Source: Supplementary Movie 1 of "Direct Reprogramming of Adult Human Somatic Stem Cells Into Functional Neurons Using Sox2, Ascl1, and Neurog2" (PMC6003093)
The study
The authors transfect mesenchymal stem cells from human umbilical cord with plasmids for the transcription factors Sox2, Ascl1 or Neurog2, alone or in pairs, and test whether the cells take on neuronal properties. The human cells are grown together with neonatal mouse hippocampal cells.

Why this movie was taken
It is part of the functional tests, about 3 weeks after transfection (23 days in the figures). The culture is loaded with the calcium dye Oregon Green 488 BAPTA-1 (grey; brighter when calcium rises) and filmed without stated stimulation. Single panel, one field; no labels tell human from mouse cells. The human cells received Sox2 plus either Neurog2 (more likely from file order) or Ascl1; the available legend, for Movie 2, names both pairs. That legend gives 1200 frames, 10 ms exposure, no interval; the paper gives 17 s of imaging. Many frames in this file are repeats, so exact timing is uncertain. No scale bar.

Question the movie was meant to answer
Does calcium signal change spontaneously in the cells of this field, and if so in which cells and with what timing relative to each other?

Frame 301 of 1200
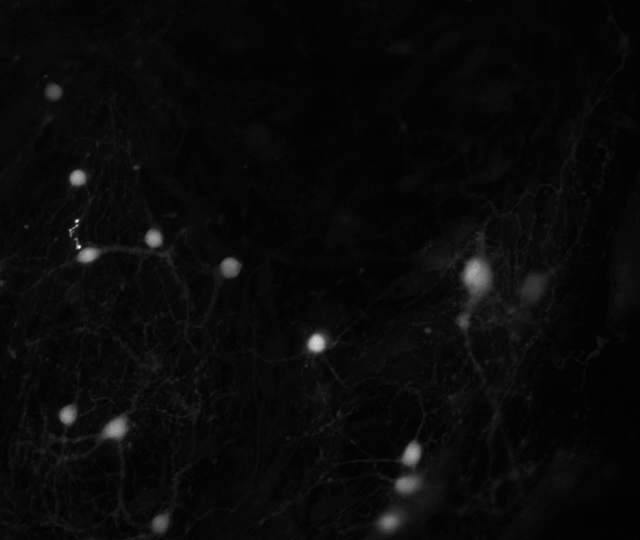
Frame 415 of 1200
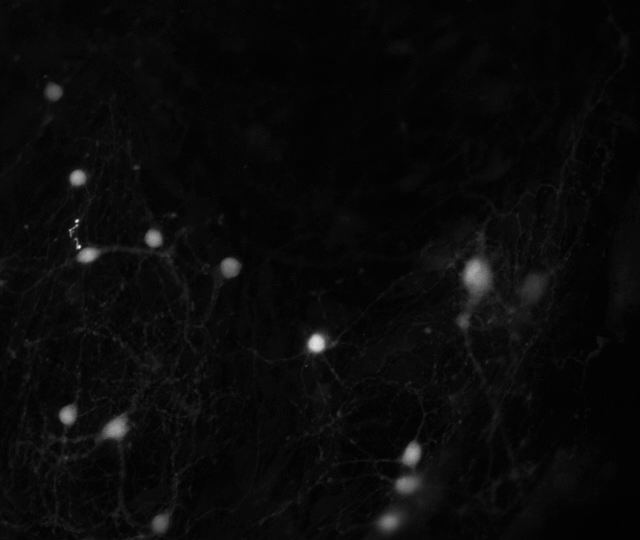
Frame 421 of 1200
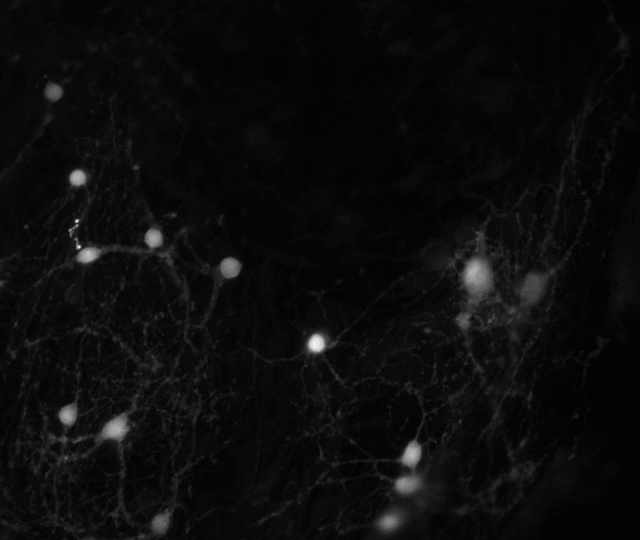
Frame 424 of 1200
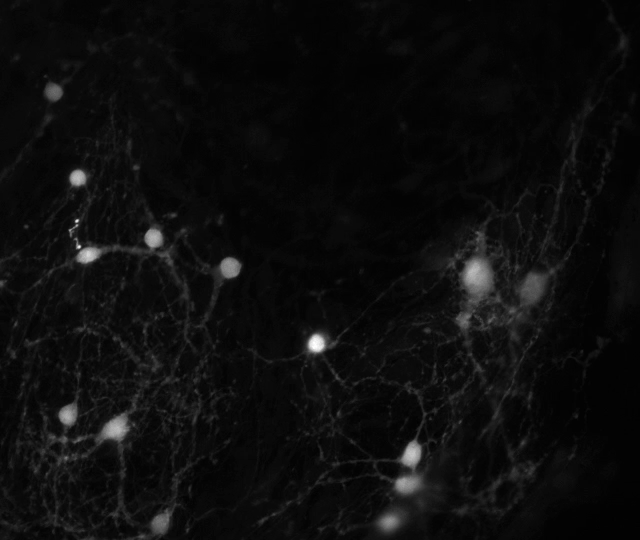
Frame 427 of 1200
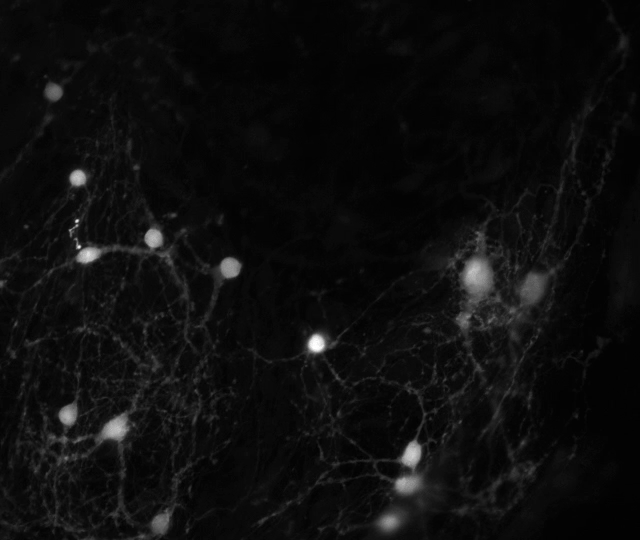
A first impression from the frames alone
A small, scattered set of cells fires together twice, and the second time a network burst follows. Seen: three well separated somata step up by 3 to 4% near frame 207 while most closer neighbours stay flat. The same three step again at 385 to 391, with further steps in some of them to 415, and the whole field rises from 417. Known: in some cortical cultures certain neurons reliably fire first in bursts. Inference: these cells may form a functional subnetwork that can recruit the rest only when it fires repeatedly. One failed volley and one staircase before a burst suggest a recruitment threshold, though a hidden common input would look the same.

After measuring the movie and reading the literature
A few neurons fire together between bursts
In two movies a few separated neurons made small calcium steps together, first without and later just before a wider burst, so small co-firing groups are real here, but nothing shows that they set off the bursts.

Stated first: whether these cells trigger bursts cannot be tested from these files, and the order measurements speak against it.

What is seen is solid. In Video_1, 3 of 15 ROIs step up 3-4% together at frames 205-209, about 12 SD above sham, with quiet cells closer by than other members. The same 3 step again at 385-391, with the multipolar cell weakly (chance overlap P = 0.009), and their neurites light up alike (r = 0.63). Keyframes, drift and background bleed were checked and do not explain it. The fourth cell named, outermost upper left, joins at 399. Equal step heights suggest single spikes, which is inferred.

The proposed recruitment by repetition is weak. It rests on one volley without and one with a burst. At the main rise the central cell is early (415) but arch and small rise at 419 and 421, after two non-members (417). A second wide event at 1161 has no trio prelude. Cells outside the field may drive everything.

Video_2, the only other movie, supports co-firing groups more strongly than it supports leaders. Four of 13 somata step before both of its rises (chance P = 0.007). The first rise spares three sites that the second recruits. Between them, cell 3 steps six times; the human cell joins 6 of 6, cell 1 joins 5 of 6, the other ten somata none. Cells 6 and 10, prominent before the rises, take no part, so there is no single fixed early set. Five of the six small volleys have no rise within 60 frames, though the network was then recovering from a rise. The human cell's small steps could come from a mouse process crossing it; they run along its DsRed-marked process, but one cell is not proof.

The source paper reports synchrony within about 15 ms and plots the early step and staircase of two cells in Fig 4C without comment. Fig 3 places the trio among mouse neurons and identifies the human cells. Fig 5, cited in the movie legends, shows patch-clamp only, including EPSCs in human cells.

Burst leaders with variable success are known, consistently first neurons are known, apparent leaders can be relays, and one excitatory cell can synchronise interneurons. The first reader's finding is a new case of a known kind. The human cell's one-to-one steps with mouse neurons are the part most worth a follow-up: long recordings, synaptic blockers, and dual-colour imaging at higher magnification.

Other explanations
1. Unseen common driver outside the field or in thin neurites: about 45%, overlaps the best explanation; for, active neurites at 207 with no obvious active soma; against, nothing in the files. 2. Trio directly recruits the burst, about 15%: for, volley 2 begins about 0.45 s before; against, order at burst and event 1161. 3. Early cells are interneurons, about 35%, compatible with the above: beaded processes only, no marker. 4. Chance coincidence, under 3%. 5. Keyframe, flicker, drift or neuropil bleed, under 2% for the trio. For the human cell in Video_2, a mouse process crossing its soma is a real alternative, about 35%: for, crowded neurites there; against, the step survives background subtraction and follows the thick process that DsRed marks in Fig 3H.

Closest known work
Nearest: PMC11555060 (opened, passages): stimulating single leader neurons started bursts with 10-98% probability, so failed and successful recruitment was shown causally. PMC3704672 (opened): some neurons consistently fire first at burst onset, over many bursts on arrays. PMC5549760 (passages): local communities amplify background firing before bursts. PMC6554329 (passages): early-leader subnetworks, with the warning that leaders may relay activity from outside the recorded area. PMC10034414 (passages): cultured hippocampal interneurons fire together within +/-4 ms, driven by one excitatory cell. PMC12839610 (passages): GABAergic neurons respond ahead of others to drugs or depolarisation. Left as new: optical view of somata and neurites in the same small volley, and in Video_2 a human reprogrammed cell stepping one-to-one with one or two mouse neurons outside bursts. I found neither in print in the searches made.

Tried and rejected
Keyframe or flicker artefact: step is off the keyframes, sham at most about 1%. Neuropil bleed: reduces the multipolar cell from +1.1 to +0.4% at volley 1 but not the trio. Drift: sham map shows only small edge signals. Trio as consistent leaders: rejected, order differs at the main rise and at 1161. One fixed early set in Video_2: narrowed, since cells 6 and 10 are absent from the six small volleys and cells 3, 7 and 1 carry them; cell 1 is in neither early-step list (z -1.5, 3.8). Pairwise maps of five small volleys correlate unevenly (0.02-0.47, sham 0.05-0.08), so the map test is weak for these and the soma test carries the claim. Saturation: cells 1 and 3 clip in about 10% of pixels over the movie, the human cell and 4, 5, 6, 10 much less or not. Human cell among the Video_1 trio: rejected; the human soma there is among the last 3 of 15 ROIs to rise.

